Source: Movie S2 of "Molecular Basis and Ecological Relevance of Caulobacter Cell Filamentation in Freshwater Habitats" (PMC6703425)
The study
The authors ask how the freshwater bacterium Caulobacter crescentus changes its cell shape and size with growth conditions, and what this could mean in its habitat, where it lives both free-swimming and attached to surfaces.

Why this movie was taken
The usual laboratory strain, NA1000, cannot make holdfast, the adhesive polysaccharide used to stick to surfaces. The authors therefore used the holdfast-producing wild type CB15. Exponential-phase cells in PYE (rich medium) were loaded into a CellASIC ONIX2 microfluidic plate at 30°C, with flow pressure set at 2 lb/in². They imaged the wide medium channels leading into the growth chamber, where swarmer cells can swim and settle without being trapped by the chamber ceiling. This movie covers the initial period after loading. Single greyscale panel, apparently transmitted light (probably phase contrast, 100x objective); no fluorescent marker is mentioned. About 75 frames; the frame interval and scale are not given, and no clock or scale bar is visible in the frames supplied.

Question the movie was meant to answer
How do the cells behave at the channel surface over time after loading?

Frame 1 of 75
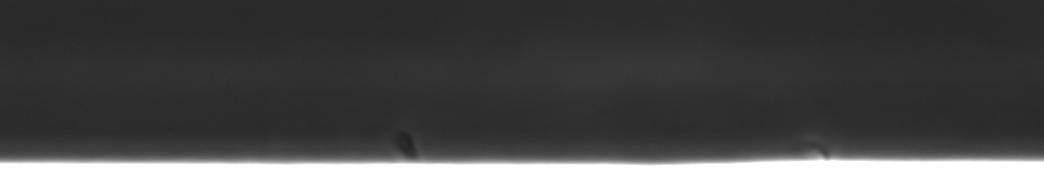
CB15 lives a two-stage life. Each division yields a flagellated, piliated swarmer, which disperses and delays DNA replication, and a stalked cell, which can stay anchored by holdfast at the tip of its stalk and divide again. From other work, a swarmer that touches a surface is held by its polar pili; pilus retraction and obstruction of the flagellar motor then trigger holdfast secretion within seconds to minutes, turning a reversible touch into near-permanent adhesion. A swarmer that meets no surface makes holdfast later, as it differentiates into a stalked cell. NA1000 lacks this glue, so CB15 is needed to ask whether cells can colonise a channel wall while medium flows past, and what they do once there.

Just after loading, the surface is almost uncolonised. The channel lumen holds no resolvable cells, although fast swimmers could blur out or lie out of focus, and the close-up region beside the wall is empty. Only two small bodies touch the wall: a dark, rod-like one projecting into the lumen, as a cell held by one pole would, and a fainter, smaller one farther along. Both are probably early settlers, but one frame cannot exclude debris or wall defects; growth, division or swaying in flow would identify them as cells.

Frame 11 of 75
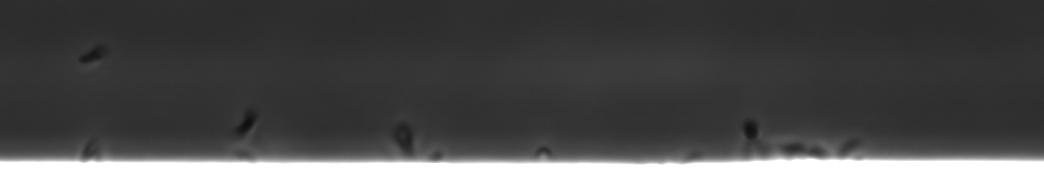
Swarmers are now colonising the channel. For roughly the first half of the interval only the two original bodies hold the wall, then about ten more appear along it by frame 11. These sites are widely spaced and mostly empty beforehand, so arrival from the medium explains them better than division in place. The tight group at the fainter founder's site is less clear: it could combine new settlers with daughters that landed nearby.

The first dark body keeps its foothold while its free end changes angle and outline, supporting a living cell held at one pole. A newcomer away from the wall stays almost in place too, turning from a round, end-on profile to a tilted rod, so it is probably pivoting on the channel's floor or ceiling. Polar pili or fresh holdfast would both give this freedom. Neither is visible, but staying put over several frames suggests that holdfast has probably begun to secure some cells.

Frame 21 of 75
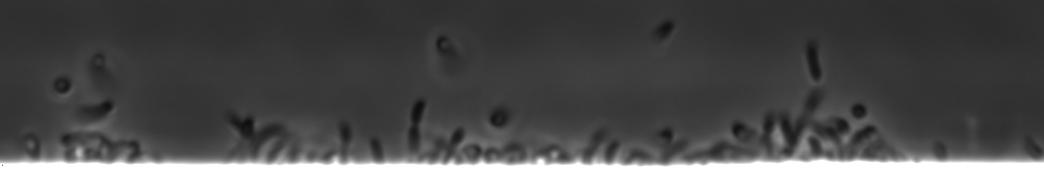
The attached population is now multiplying quickly, from about a dozen wall cells to a patchy fringe with dense clusters. Cells hold roughly 10-25% of the wall at frame 11 and 65-80% at 21, with bare stretches left beyond the main cluster; the occupied share doubles about every four to five frames up to 19. Low bodies first appear along the sparse middle stretch around 13-14, then stand out as curved cells by 16-18. Settling swarmers probably still seed gaps, but thickening around earlier settlers makes local division an increasingly likely contributor, although no wall cell can be followed through it.

A cell away from the wall shows the likely process better. Present from 11, it keeps one pole in place while lengthening through 18; by 19 a second body lies at its far end, and by 20-21 that body sits apart but nearby. This fits an anchored mother whose daughter attached about one cell length away. An end-on newcomer joins them at 20, so settlement adds to the same group.

Many wall cells arch with the free pole near the surface. In other work, curvature in flow brings the daughter's piliated pole to the surface, promoting attachment beside the mother [PMC6554397]. Attachment remains selective: one lumen cell at 13 is gone by 14, whereas another arriving at 14 stays through 21.

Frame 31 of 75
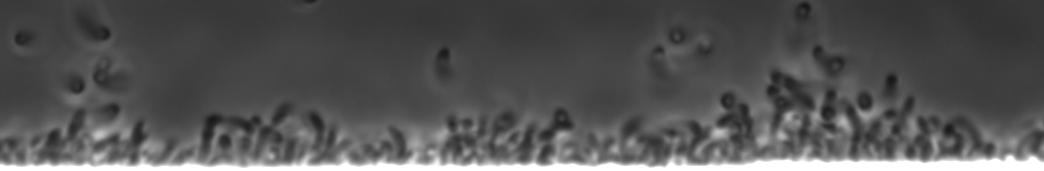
The attached population is changing from a patchy fringe into a confluent lawn, and its densest cluster is becoming a multilayered mound. Cells fill most remaining wall gaps by about frame 28, including the sparse stretch beyond the mound; the mound then gains height through 31. Crowding makes individual wall cells hard to follow, but continued growth with daughters attaching nearby, plus settlement from the medium, would explain the spread. The mound's upper cells probably hold on to the floor, ceiling or neighbouring cells, perhaps through holdfast or long stalks; end-on profiles favour floor or ceiling for some.

Cells away from the wall show how clusters begin. A short rod that settled above the mound by 19 lengthens by about half by 22, pinches near one end at 23 and is a V-shaped pair from 24 through 31. This is the clearest division so far, and the daughter stays beside its mother; from settling to separation takes about five frames, close to the rate at which the wall filled. Elsewhere one rod gains a close neighbour at 23 and a third at 24, too quickly for division alone, so swarmer arrival probably contributed. An isolated cell keeps its foothold while changing orientation, yet gains no lasting neighbour: anchorage alone does not guarantee a cluster, perhaps because its daughters swim away.

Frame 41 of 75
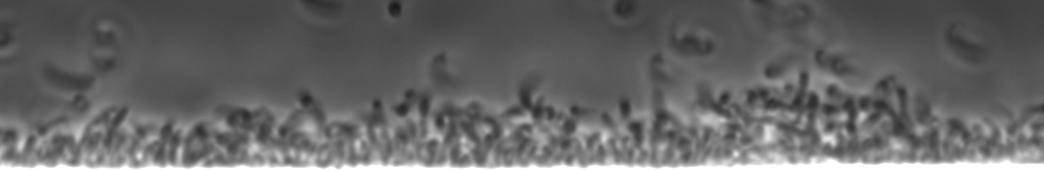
The lawn is now thickening along the whole wall, while the mound broadens rather than rising. By frame 41 the remaining shallow stretches have filled and the neighbouring lawn approaches the mound, whose crest is little higher than at 31. Division within the lawn probably now supplies much of this biomass, with daughters sticking nearby; upper cells may hold the floor, ceiling or other cells. Overlap through the channel's depth also makes the layer look denser. Cells at every depth change orientation and neighbours so much from one frame to the next that almost no arrangement survives four frames: this is a mobile, actively growing crowd, and lineages cannot be followed.

Settlement continues away from the wall: one newcomer, present by frame 33, keeps its place through 41 and changes from a compact profile to a longer curved one, through growth, tilting or both. The long-standing isolated cell lengthens and shortens repeatedly: it is extended at 33-35, shorter at 36, extended at 37-39 and shorter at 40-41, always on the same foothold and still alone. The interval of four to five frames resembles the time the off-wall rod took to divide, so repeated division with loss of each daughter is a good fit, though pivoting out of focus could look similar.

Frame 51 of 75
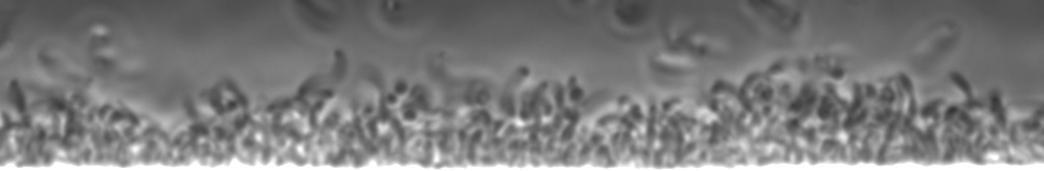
The biofilm is now levelling: the lawn catches up with the mound, whose crest gains little. Along most of the wall a disordered stack several cells deep builds above the row of upright cells, which can still be made out at the base, and a new hump builds from about frame 44 at the end of the channel wall farthest from the mound. Thickening is uneven, because the shallow gap beside that hump hardly rises. Such local build-up fits daughters staying near their mothers better than uniform settlement, though lineages remain untraceable.

Cells at the lumen edge turn over. A curved cell on the new hump holds its place from 46 to 50, and only a fainter profile lies just above it at 51, so it may have tilted rather than left; an upright rod nearer the middle is present at 44-46 and gone by 47. Swarmer release, shear or tilting out of focus could explain this, and loss from exposed edges may limit the mound's height.

Away from the wall, a curved cell beyond the mound lengthens through 43 and is abruptly shorter at 44, with a separate body toward the wall, as if it had divided and released its daughter; it then lengthens again through 51 on the same foothold. Such cells show durable anchorage, yet found no comparable mounds.

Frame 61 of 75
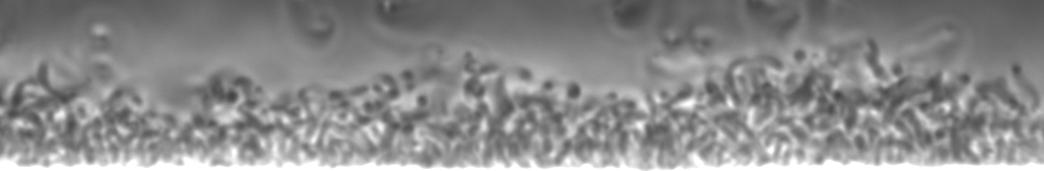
The biofilm is now settling down from the wall outward while its outer cells keep reshaping it. Between frames 41 and 51 neighbouring cells were reshuffled almost completely within four frames; by 56-60 the cells nearest the wall largely keep their arrangement, while those nearer the lumen still change. Crowding may be locking the deep cells in place, or growth there may be slowing as nutrients or oxygen run short; the unknown frame interval means that closer spacing of the frames cannot be excluded.

Between 53 and 58 the middle lawn bulges into a dome: cell bodies arc around a paler core, which looks more crowded by 61. A rosette-like group, with stalks and holdfasts facing inward, could give this pattern, as could an arch of long cells or out-of-focus overlap; neither stalks nor holdfast can be seen. At one flank of the mound, upright cells keep their stance through 56, then a band of cells arches over the adjoining dip by 58 and remains through 61. That step looks too abrupt for growth alone; crowded cells probably toppled or were pushed outward while still anchored.

Edge retention differs. One end-on cell beside the dome holds its position, consistent with durable attachment, whereas a curved cell beyond the mound disappears between 54 and 56 through release, shear or reorientation.

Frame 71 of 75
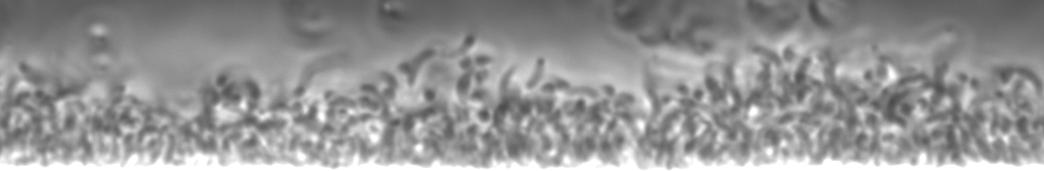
The biofilm gains little height and its interior has almost stopped rearranging, so growth itself has probably slowed rather than merely being balanced by release. From 66 to 70 most deep cells keep both place and neighbours, whereas the same span reshuffled nearly all of them around frame 41; change is now greatest at the lumen edge. Nutrient or oxygen shortage, crowding, or frames taken closer together could each explain this. In static C. crescentus biofilms, poorly aerated regions do become oxygen-limited [PMC9851616], but nothing here reports oxygen.

On the mound, a long arched cell keeps its outline through 64, then a shorter tilted rod lies there by 68, while the end-on cell beside it stays. Division with daughter loss could explain this, as could pivoting. Elsewhere in the lawn, a cell bows outward at 64-66 over a pale gap and by 71 gives way to a faint, raised profile, as if one end had come free. On the dome, two bodies joined by a thin link appear by 68 and persist to 71, along with upright rods on its flank. The link could be a division constriction, a stalk or chance overlap.

Away from the wall, a small cluster gains another body at 64, and a newcomer holds on near it from about 63, looking clearly curved by 66. Off-wall clusters can still grow, though they remain small.

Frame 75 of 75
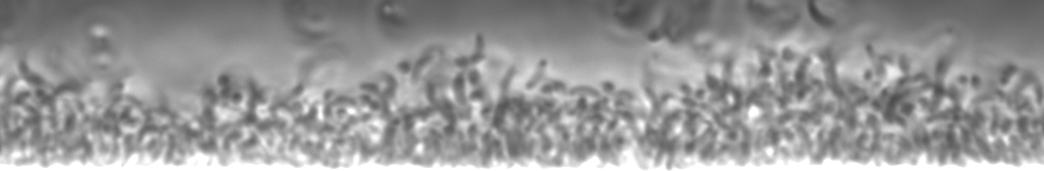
The biofilm ends the movie as a dense, nearly static layer whose remaining movement is at a few exposed cells. Overall height barely changes, and from 71 to 75 the deep cells hold almost the same arrangement. That quiet interior suggests that growth and division have become slow or rare there, or that crowding has locked the cells in place; closely spaced frames could also contribute.

On the dome, the thin link fades across 72-73 while its outer body stays, looking almost end-on. By 74-75 an upright rod stands there, its base meeting the cells below. Completed division could explain the lost link, but a curved cell tilting through focus fits the changing profiles equally well. An end-on neighbour also becomes an elongated, curved profile at 75, too abruptly for growth alone. Similarly, a small compact body on the mound becomes a slender tilted rod by 74. At the mound's far flank, a long arched cell persists through 74, then gives way to a shorter body, consistent with daughter release or reorientation. A compact body beside the off-wall cluster at 74-75 takes the place of a tapered one seen at 71-73, so it is probably a tilted resident.

Overall, CB15 goes from sparse attachment to a multilayered biofilm that then quietens, consistent with holdfast anchorage and local daughter retention; retention was seen clearly in one off-wall pair, holdfast not at all.

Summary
CB15 couples dispersal to attachment: each division yields a motile swarmer and a stalked cell, and in other work surface contact leads through pili and flagellar arrest to holdfast secretion. Here only two bodies, probably founders, touched the wall in frames 1 to about 6. Roughly ten more were present by 11, at scattered sites best explained by settling swarmers. Cells then filled the wall with a doubling time of about four to five frames, holding 65-80% of it by 21 and nearly all by 28. An off-wall rod lengthened, pinched and became a lasting pair between 19 and 24, showing division with daughter retention. The cluster at the fainter founder's site grew into a multilayered mound by 31. Its crest then rose little while the rest of the lawn deepened through 41-51 and the middle bulged into a dome by 58. From about 54 the layer became quieter, first next to the wall and then outward; by 71-75 its interior hardly changed over four frames, although edge cells kept reorienting. Growth had probably slowed, or crowding had locked cells in place. Holdfast and pili were never resolved, and no stalk could be identified with confidence.

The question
The movie answers the question clearly at the population level. CB15 cells settle on the channel wall (frames 1-11), multiply into clusters (13-21), merge into a continuous lawn (about 28-41) and build a multilayered biofilm that becomes quiet (about 54-75), with medium presumably flowing past. Off-wall cells that keep their places while pivoting support durable attachment at one end; one lengthened and shortened repeatedly every four to five frames, as a mother losing successive daughters would. The answer is partial for mechanism: one off-wall division with daughter retention can be followed, but on the wall settlement and retention cannot be separated, and holdfast's role is inferred. Without a frame interval or scale, hours and thickness remain unknown, and closer frame spacing late in the movie cannot be excluded.

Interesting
Early settlement may shape later architecture. The fainter founder's site became the first mound and still belonged to one of the tallest regions at 75. I am moderately confident of the persistence, but not of clonal descent, because a wall defect could attract settlers. Mixed fluorescent strains would show whether mounds are clonal; in other work, C. crescentus clones mix in weak flow and segregate in strong flow [PMC6554397].

The side wall became crowded while off-wall cells formed only small groups. The same channel held a rod whose daughter stayed and a lone cell that gained no lasting neighbour, so daughter fate may vary between neighbours. Slower flow near the wall's corners or more swarmer encounters there could favour the wall. My confidence is low to moderate, since one focal plane samples floor and ceiling poorly. Confocal stacks at several flow rates would test it.

The biofilm quietened from the wall outward. Loss from the edge alone would not still the interior, so slower growth or jamming is more likely; confidence in the quieting is high, in its cause low. In static C. crescentus biofilms, oxygen-poor regions show more cell death, and released DNA keeps newborn cells from joining [PMC9851616]. An oxygen or growth reporter, with known frame times and varied flow, would separate starvation from jamming.

